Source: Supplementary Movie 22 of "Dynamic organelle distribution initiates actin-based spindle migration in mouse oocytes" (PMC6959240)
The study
The authors examine how formin-2 (FMN2), a protein that nucleates actin filaments, takes part in positioning the meiosis-I spindle in mouse oocytes, using mutant constructs, live imaging, a mathematical model and optogenetics.

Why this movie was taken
It tests local control of actin nucleation by light. A live meiosis-I oocyte expresses miLID-EYFP-Sec61β, an endoplasmic reticulum (ER) membrane protein (left, yellow), and the actin-nucleating C-terminal half of FMN2 fused to mCherry-mSSPB R73Q (middle, red). 488 nm light makes the two bind, recruiting FMN2-C to the ER where lit. One spindle pole is lit first and the opposite pole later (about 2 and 86 min in the matching figure). Right: transmitted light; the text supplied does not explain the magenta arrows. Images were taken every 20 s; the printed clock (h:min:s) runs from 0 to 3:31:20. No scale bar is visible in the frames shown.

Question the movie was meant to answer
Does the position of the spindle and chromosomes change after each illumination, and if so, when and in which direction?

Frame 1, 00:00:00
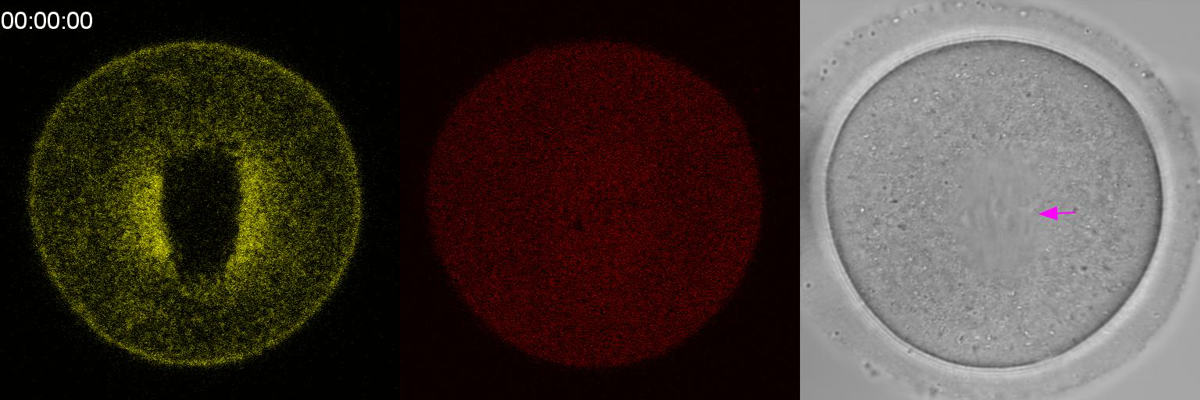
This mouse oocyte is in meiosis I, with its spindle still close to the cell centre and FMN2-C not yet gathered on the ER. Sec61β marks ER throughout the cytoplasm, densest along the two flanks of the spindle and sparser at the poles; the elongated region it leaves empty is the spindle, whose packed microtubules probably exclude these membranes. In transmitted light the same region is smooth and free of granules, and the arrow points to about its equator, where metaphase chromosomes would be expected, though they have no label here. A zona pellucida surrounds the cell.

FMN2-C is spread almost evenly, even across the spindle region, without the ER's pattern. It therefore looks mostly soluble, as expected before the light-driven binding partner engages.

From other work, the spindle forms near the centre and must reach the cortex so that division yields a large egg and a small polar body. This needs FMN2-nucleated actin, and FMN2 has been found on ER around the spindle. Whether that actin pushes from behind or pulls from ahead has been debated. Lighting one pole, then the other, should concentrate nucleation at each in turn: movement away from the lit pole would favour pushing, movement toward it pulling.

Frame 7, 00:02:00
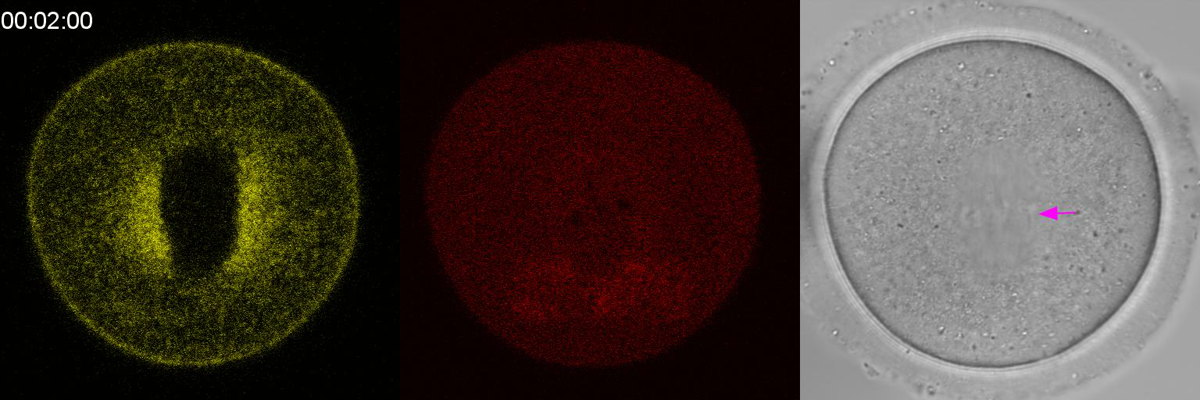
FMN2-C is now being captured onto ER beside one spindle pole, so the light-driven binding is working locally. A small patch of FMN2-C appears just beyond that pole by 0:40, and little changes by 1:20. By 2:00, it has become a broad band across the pole and the cytoplasm on either side. This sudden widening, with a straight edge on the cortical side, probably reflects a larger lit area rather than FMN2-C spreading along membranes. Sec61β shows no matching build-up, so FMN2-C is joining ER that was already there, probably from the soluble pool.

Actin is not labelled, so new filaments there are only expected. The spindle, its ER-rich flanks and the smooth region in transmitted light have not visibly moved: recruitment precedes any displacement.

Small gaps in FMN2-C near the spindle equator are probably chromosomes excluding the protein, so the earlier "almost evenly" needs that exception.

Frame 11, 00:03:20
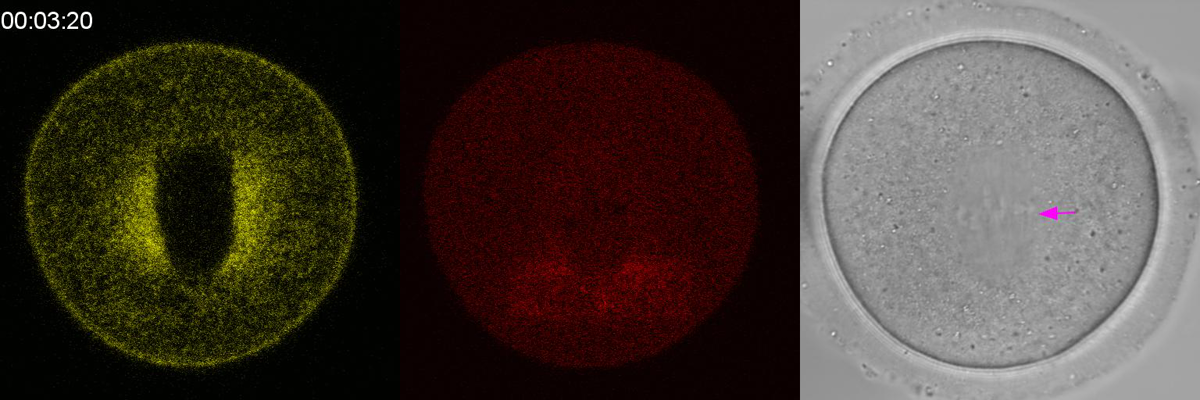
The ER around the lit pole is holding more FMN2-C, making it a concentrated and so far local site of probable actin nucleation. By 2:40 FMN2-C fills the band more strongly, with a rounded gap where the spindle end enters it. Sec61β is missing from that same end, so capture follows ER membrane and spares the spindle interior.

By 3:20 FMN2-C is strongest on ER just beyond the pole and at its sides, with the band's edges still in place. In HeLa cells, an iLID–SspB pair lets go with a half-time of about 20 s in darkness (PMC10393062). If the pair used here is similar, escaping FMN2-C would soon be released, helping confine it. FMN2-C is about a tenth fainter in the unlit cytoplasm than at 2:00, perhaps because the soluble pool is being drained, though bleaching could do the same.

The spindle shows no clear displacement. The whole oocyte has drifted very slightly in the direction of the lit pole, and the ER-free zone and chromosome gaps have not moved toward that pole within it. Any force is not yet visibly moving the spindle.

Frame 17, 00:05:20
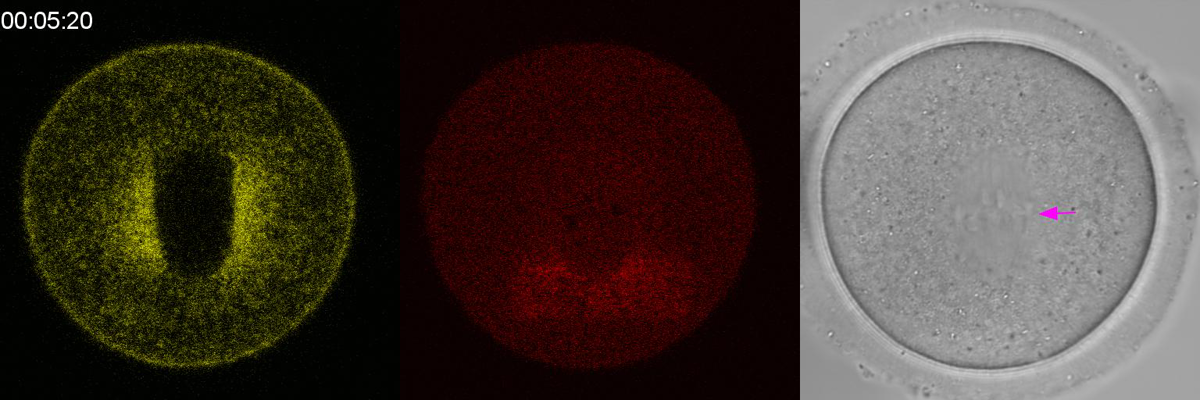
The lit ER is now holding its FMN2-C steadily, so probable actin nucleation remains concentrated at this one pole. From 4:00 to 5:20, FMN2-C fills the band more evenly on both sides of the spindle end but gains little overall, suggesting that capture is nearing a balance with release. Its borders stay put, and the ER-rich flanks beyond them still gain no obvious FMN2-C, although they have plenty of Sec61β. Light, more than the amount of membrane, is setting where it binds.

The ER-free zone changes shape: its tapered end at the lit pole becomes blunter, probably through spindle tilt, a focus change or ER rearranging around the pole. Its far end seems to edge toward the lit pole only because the whole oocyte drifts that way by about 0.3% of its diameter; within the oocyte, both ends hold to within about that amount. The chromosome gaps in FMN2-C likewise show no shift toward the lit pole, and the equator in transmitted light has barely moved. Neither pushing nor pulling is yet supported.

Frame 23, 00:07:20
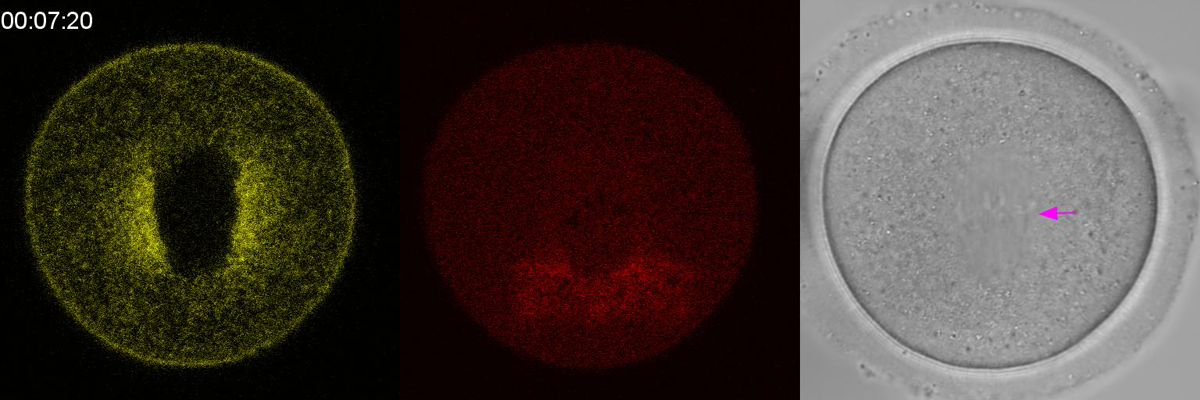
The spindle is still holding its place about five minutes after FMN2-C became concentrated at one pole, so recruiting the nucleator has not yet produced clear transport. The band of FMN2-C on the lit ER keeps its borders and roughly its strength through 7:20, which fits the suggested balance between capture and release. It still dips around the spindle end, where Sec61β is absent.

Both ends of the ER-free zone, and the smooth spindle equator beside the arrow, stay within about 1% of the cell's diameter of where they were in the oocyte. The outline of the zone varies from frame to frame, with the far end rounding by 7:20, so the blunting noted at 5:20 was probably a fluctuation in the surrounding ER or focus rather than an early step of movement. The chromosome gaps in FMN2-C also change in number, so a shift of 1% or less would be hard to recognise.

The delay may mean that actin, unlabelled here, must first build up into a network able to move so large a structure, or that the force is still balanced by resistance around the spindle. Pushing and pulling both remain open.

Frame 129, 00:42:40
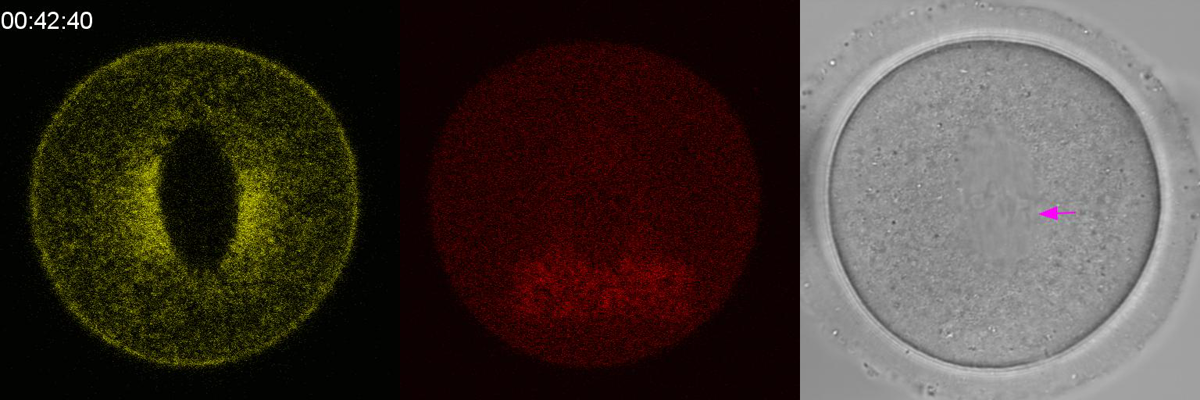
The spindle has begun to move slowly away from the pole where FMN2-C is concentrated, the first sign in this movie that favours pushing over pulling. The drift becomes recognisable at about 10–12 minutes, some ten minutes after recruitment, and most of the chromosomes' advance comes between then and 30:00. By 42:40 the chromosome gaps in FMN2-C have shifted by about 3% of the cell's diameter since 7:20. The far end of the ER-free zone has advanced about 6% toward its cortex and the end facing the lit cytoplasm has drawn back about 2%, while the oocyte stays put. All parts move the same way, so this is more than ER fluctuation. The chromosomes make no clear progress after 30:00, although the leading end still edges forward.

FMN2-C stays confined to the lit band, which is also less indented where the spindle end used to enter it, so nucleation has probably been sustained for about 40 minutes. The zone is about a tenth longer because its ends moved unequally, perhaps from spindle elongation or a change in tilt. The spindle's own migration in this direction could also explain the movement; lighting the opposite pole will test that.

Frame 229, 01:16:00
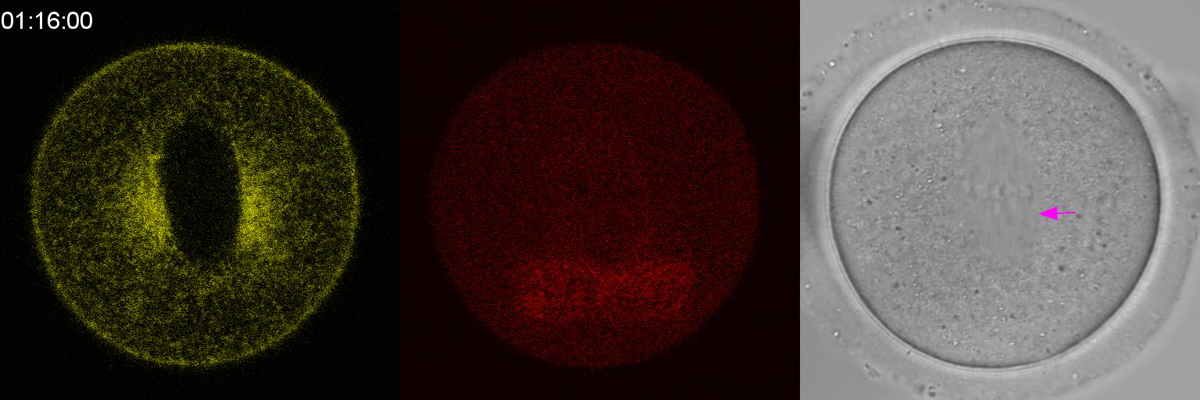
The spindle has moved further from the pole where FMN2-C is concentrated, and this time as a whole, which fits pushing better. The chromosomes have advanced about 4% of the cell's diameter since 42:40, and both ends of the ER-free zone about 2%, while its length held and the oocyte stayed put, so elongation no longer seems needed to explain the movement. In transmitted light, a row of chromosome-like bodies now crosses the spindle at mid-length, clearly on the unlit side of the arrow, which was beside the equator at the start. Their displacement since recruitment began totals nearly 8%.

FMN2-C stays in the same band, which hardly dips now: the trailing spindle end has withdrawn to its inner border. Actin probably keeps assembling there, filling the vacated space and pressing on the spindle through the network. The densest Sec61β-marked ER now flanks mainly the trailing half, so it may lag behind the spindle.

This slow drift suggests a small net force against high resistance, but spontaneous migration in this direction is still possible.

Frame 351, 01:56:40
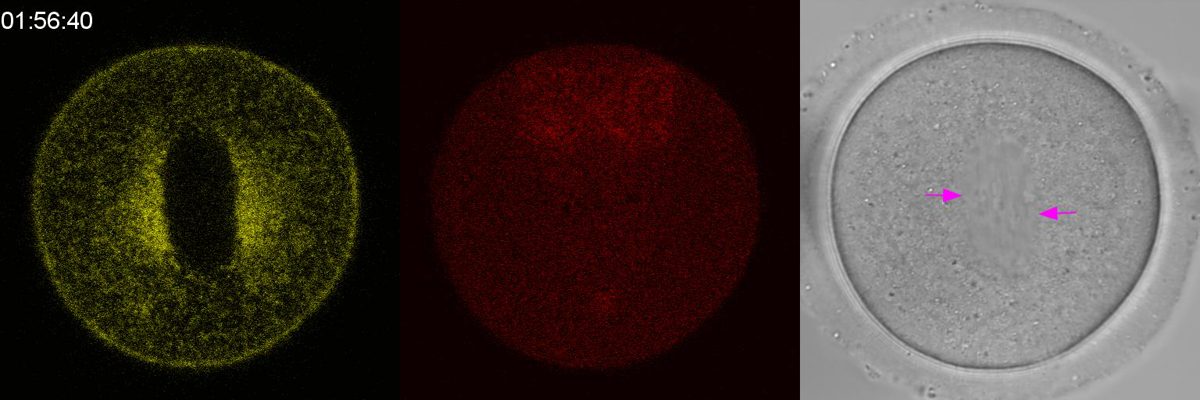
The spindle has reversed direction, moving away from the newly lit pole, where FMN2-C is now concentrated. This supports pushing and makes continued spontaneous migration unlikely. The first band begins to fade at about 1:22:00, is half gone within about a minute and a half and almost lost by 1:30:00; the opposite band appears by 1:24:00. The chromosomes stop advancing at about 1:20:00–1:23:00 and are moving back by 1:30:00. By 1:56:40 they have returned about 4–5% of the cell's diameter, more than half their earlier displacement, and lie level with a point between the two arrows. Both ends of the ER-free zone have shifted back by about 2–3%. Return slows after about 1:49:00.

FMN2-C capture is therefore reversible. The small patch left at the first-lit pole lies where one appeared at 0:40, before the first band, and it keeps its place in the field as the oocyte drifts. It is thus more likely a spot still receiving light than a stable clump.

The new band is weaker than the first and still dips around the trailing spindle end. Actin, if it follows FMN2-C, is now being assembled on this side. Loss of the old network could also let the spindle relax toward its start; travel beyond that would argue for active pushing.

The densest Sec61β-marked ER still flanks the same half, now the leading one, so the lag suggested at 1:16:00 no longer explains its asymmetry.

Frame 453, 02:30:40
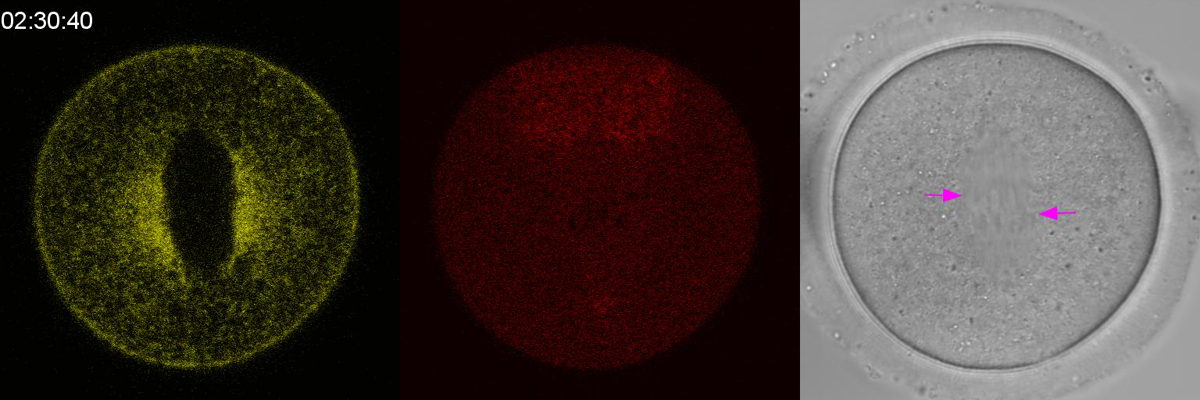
The chromosomes have continued away from the newly lit pole, in a further step of about 3% of the cell's diameter that brings them back to about where they began. Their gaps in FMN2-C, earlier between the two arrows, now lie level with or just beyond the arrow nearer the first-lit pole, which probably marks the starting equator. Chromosome-like bodies in transmitted light agree. Neither end of the ER-free zone has clearly followed, and its leading end is ragged and changing. Its outline is thus a poorer guide than the chromosomes, unless these have shifted within the spindle. Most of the gain was present by 2:23:20, with little steady progress since.

FMN2-C still fills the band at an unchanged level, and its inner border is now nearly straight, with the trailing end of the ER-free zone lying against it. Sustained actin assembly could be filling behind the spindle, as in the first round. Pushing remains the better fit, but elastic or viscous relaxation toward the start would end in the same place. Clear travel beyond it is still missing. The small patch at the first-lit pole persists without moving, as continued light at one spot would explain.

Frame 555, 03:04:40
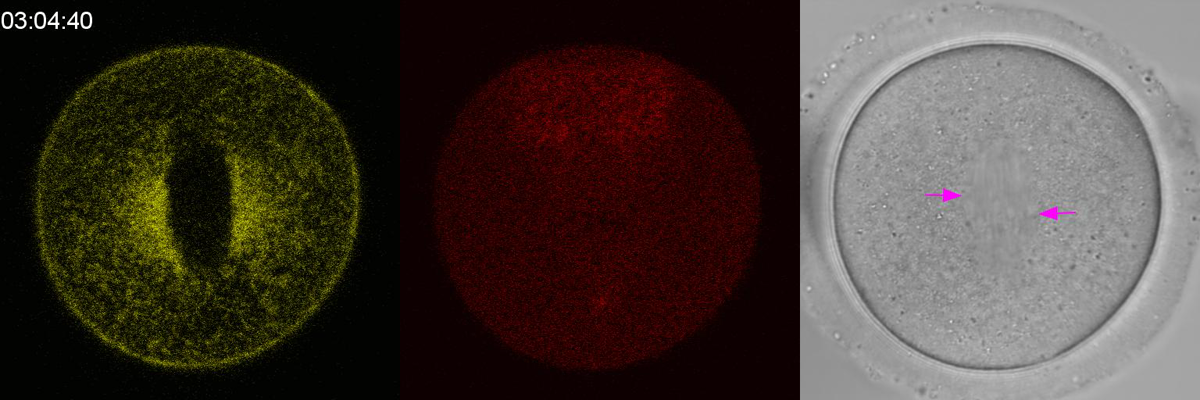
The spindle holds near its starting position until about 2:50:00, then begins to edge past it despite no increase in recruitment. The chromosome gaps in FMN2-C remain a single row, now just beyond the arrow nearer the first-lit pole, having gained only about 1% of the cell's diameter over the whole interval, nearly all of it after the halt. That hints at travel past the start, as pushing predicts, but it is too small to exclude relaxation.

The trailing end of the ER-free zone has withdrawn by about 2–3%, while the leading end has not advanced. The zone is therefore shorter and slightly narrower, a change already present by 2:57:20. Tilt, focus or real spindle shortening could explain it, so this end alone overstates the movement. Sparse Sec61β now occupies the vacated space, and FMN2-C still fills the adjoining band at about the same strength and texture. Actin assembly there may continue, balanced for a time by resistance from the cytoplasm ahead.

The chromosomes have not visibly separated, so anaphase has not begun.

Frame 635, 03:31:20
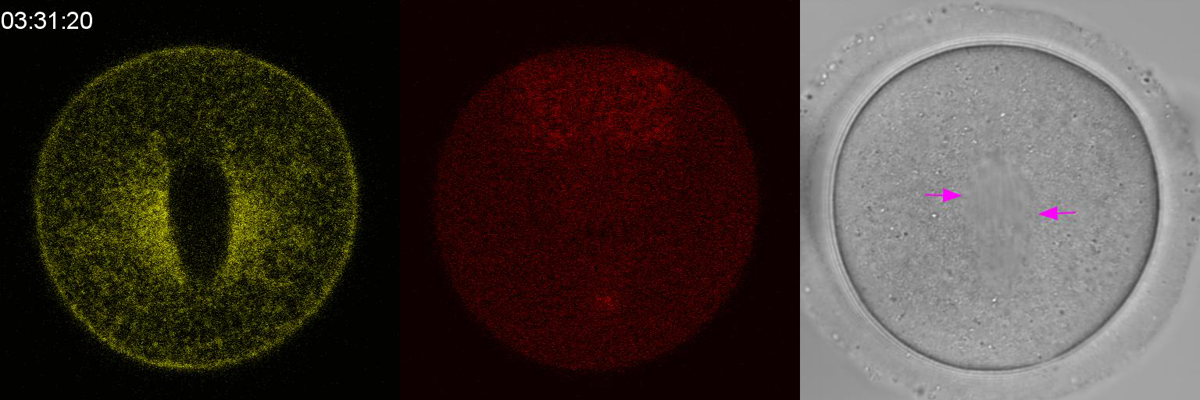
The spindle has moved again, away from the newly lit pole and now past its starting position. Active pushing therefore explains the second round better than relaxation alone. The chromosome gaps in FMN2-C have shifted about another 3% of the cell's diameter, at a slow, fairly steady pace, and lie about 4% beyond where they began after allowing for the oocyte's own drift. The faint chromosome row in transmitted light agrees. Both ends of the ER-free zone moved the same way by about 3–4% while the oocyte stayed put. The zone itself is roughly back at its original place, narrower and more tapered at its leading tip, so the overshoot is clearer for the chromosomes than for the spindle outline.

The trailing spindle end now lies clear of the FMN2-C band, with Sec61β-marked ER between them. Continued movement would then need filaments reaching beyond their nucleation site, or force passed through the intervening cytoplasm.

Displacement away from each lit pole in turn argues against pulling toward recruited FMN2-C. Actin remains unseen, however, and one oocyte cannot exclude spontaneous drift. The spindle has not reached the cortex, and its chromosomes show no separation.

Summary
In this meiosis-I oocyte, the spindle excludes Sec61β-marked ER, while soluble FMN2-C can be captured on ER wherever light falls. FMN2-C became concentrated at one pole by 2:00 and changed little after about 5:20. The spindle held its place through 7:20, then drifted from that pole, recognisably from about 10–12 minutes. By about 1:20 its chromosomes had moved nearly 8% of the cell's diameter. FMN2-C left the first site from about 1:22, half of it within a minute and a half, and appeared more weakly at the opposite side by 1:24. The chromosomes were moving back by 1:30, were near their start by 2:30:40 and about 4% past it by 3:31:20, a total return of about 12%.

Local actin assembly probably pushed the spindle slowly against cytoplasmic resistance, but actin was unlabelled. The movement is slow drift with real slow phases, notably at about 30–48 minutes and 2:23–2:50. The final overshoot is clear for the chromosomes, even after subtracting the oocyte's own shift of about 1%, and the transmitted-light row agrees. The ER-free zone is only roughly back at its start. No anaphase was seen.

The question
The movie answers this: the position changes after each illumination, in opposite directions. After the first, the spindle and chromosomes moved away from the lit pole, with a delay of about ten minutes. After the opposite pole was lit, they turned within several minutes and moved away from that pole, with pauses, to the end.

Movement away from both sites favours pushing over pulling toward recruited FMN2-C. The early return could include relaxation, since the first site was released at almost the same time, but travel of the chromosomes past their start is harder to explain that way. Other oocytes of the study urge caution: with recruitment on one side, the spindle moved away in two companion movies but toward that side, by about 7% of the diameter in two hours, in a third with weaker recruitment. The constructs in these movies are not stated in the text supplied, so the third may be a control or show spontaneous migration. One oocyte without a matched binding-deficient or light-only control cannot establish the mechanism.

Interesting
First, a small FMN2-C patch stays at the first-lit pole after the rest has released. It lies where a patch appeared at 0:40, before the band, and keeps its place in the field while the oocyte drifts. It is therefore probably a spot still being lit, not a stable clump. If so, a little nucleation may have continued ahead of the returning spindle. The illumination record would decide.

Second, the ER-free zone is about a fifth narrower and slightly shorter at 3:31:20 than at the start, after lengthening by about a tenth in the first round. The chromosomes end nearer its leading tip. ER could be closing in around the spindle, or the spindle could be compressed or tilted. I am fairly sure of the narrowing in this optical plane, but unsure of its cause. Three-dimensional imaging with a tubulin label would decide.

Third, at 3:31:20 ordinary ER separates the FMN2-C band from the trailing spindle end. Force might therefore pass through cytoplasm or an actin network beyond the nucleation site. The gap is fairly clear, its mechanical meaning speculative. Tracking actin and vesicles in the gap, then cutting the network by laser, could test this.

